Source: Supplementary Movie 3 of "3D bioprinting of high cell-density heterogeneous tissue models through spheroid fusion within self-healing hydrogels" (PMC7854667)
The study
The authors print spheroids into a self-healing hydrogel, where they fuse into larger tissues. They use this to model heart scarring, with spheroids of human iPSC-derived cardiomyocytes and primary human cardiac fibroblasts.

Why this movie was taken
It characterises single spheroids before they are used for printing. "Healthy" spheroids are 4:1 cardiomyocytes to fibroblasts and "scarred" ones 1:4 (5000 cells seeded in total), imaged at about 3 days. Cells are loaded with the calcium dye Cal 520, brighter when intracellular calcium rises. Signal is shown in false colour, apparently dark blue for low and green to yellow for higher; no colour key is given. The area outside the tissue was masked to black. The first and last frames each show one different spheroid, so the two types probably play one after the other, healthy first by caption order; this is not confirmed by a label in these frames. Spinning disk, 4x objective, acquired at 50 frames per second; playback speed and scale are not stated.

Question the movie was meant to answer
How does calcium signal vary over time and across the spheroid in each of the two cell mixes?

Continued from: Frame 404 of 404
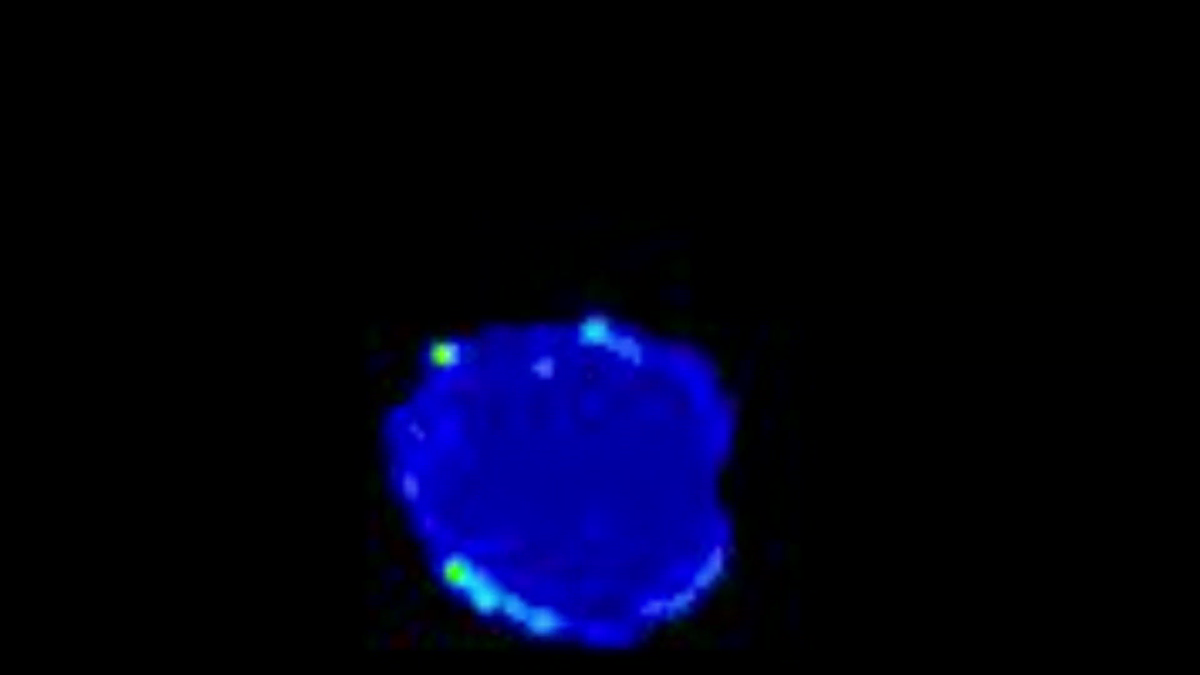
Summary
Cardiomyocytes couple electrical excitation to calcium release, mainly from the sarcoplasmic reticulum, then clear it largely through SERCA and the sodium-calcium exchanger. Gap junctions normally spread the excitation, while fibroblasts can interrupt or electrically load that network. Cal 520 reports the resulting calcium, not voltage or force.

From frames 1 to 201, the healthy spheroid fires eight near-identical transients about 26 frames apart. Its whole rim, including the weak stretch, starts to rise in the same frame, peaks four or five frames later and falls through most of the remaining cycle; the core brightens more faintly.

A different, scarred spheroid plays from frame 202. It fires at frame 225, pauses, fires again at 337 and is clearing calcium towards the end at 404. Separate rim arcs start together in both beats, while other rim stretches and the core change little. If every acquired frame is shown, the intervals are roughly 0.5 seconds for the healthy ball and 2.2 for the scarred one, but playback is unconfirmed.

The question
The movie answers this partly. Over time, calcium in the healthy ball cycles regularly with no skipped beats (frames 1–201). The scarred ball is a little over four times slower at equal playback (202–404), in the direction seen in rat co-cultures, where beating slows as the fibroblast fraction rises (PMC4632504). Its single interval cannot show whether its rhythm is regular. Across the tissue, the healthy rim rises together, whereas the scarred rim responds in patches that are the same in both beats (225 and 337). Those patches start firing in the same frame, so coupling is probably not lost outright. Signal strength cannot be compared reliably, because the healthy rim reaches the display limit and dye loading is uneven. Core activity remains unresolved, and one spheroid per mix cannot establish cause.

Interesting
The arc above the scarred ball's notch nears its peak and fades before the lower arcs in both beats. It may activate slightly earlier or release and clear calcium faster. I am fairly sure of the order, but not the cause. Simultaneous voltage and calcium imaging, with local pacing, would separate these.

Several scarred-rim spots, and part of the lower arc opposite the notch, stay bright between beats (202, 304, 404). They could be heavily loaded, damaged or calcium-overloaded cells. The persistence is clear, its meaning is not. A ratiometric calcium dye, a death stain and later troponin and vimentin staining would help.

The healthy ball levels off for only about five frames before each beat, whereas the scarred ball rests for tens of frames. When the scarred clip opens (202–224), its beating arcs sit slightly above that resting level and drift down, as they do roughly 35 to 50 frames after a beat. An unseen beat may therefore have come shortly before, which would make the rhythm irregular; this is only a guess, as the drift is small. A longer recording would settle it. Pacing both mixes at matched rates with several dye doses, then partly inhibiting SERCA, would test whether rate, buffering or removal sets the decay.

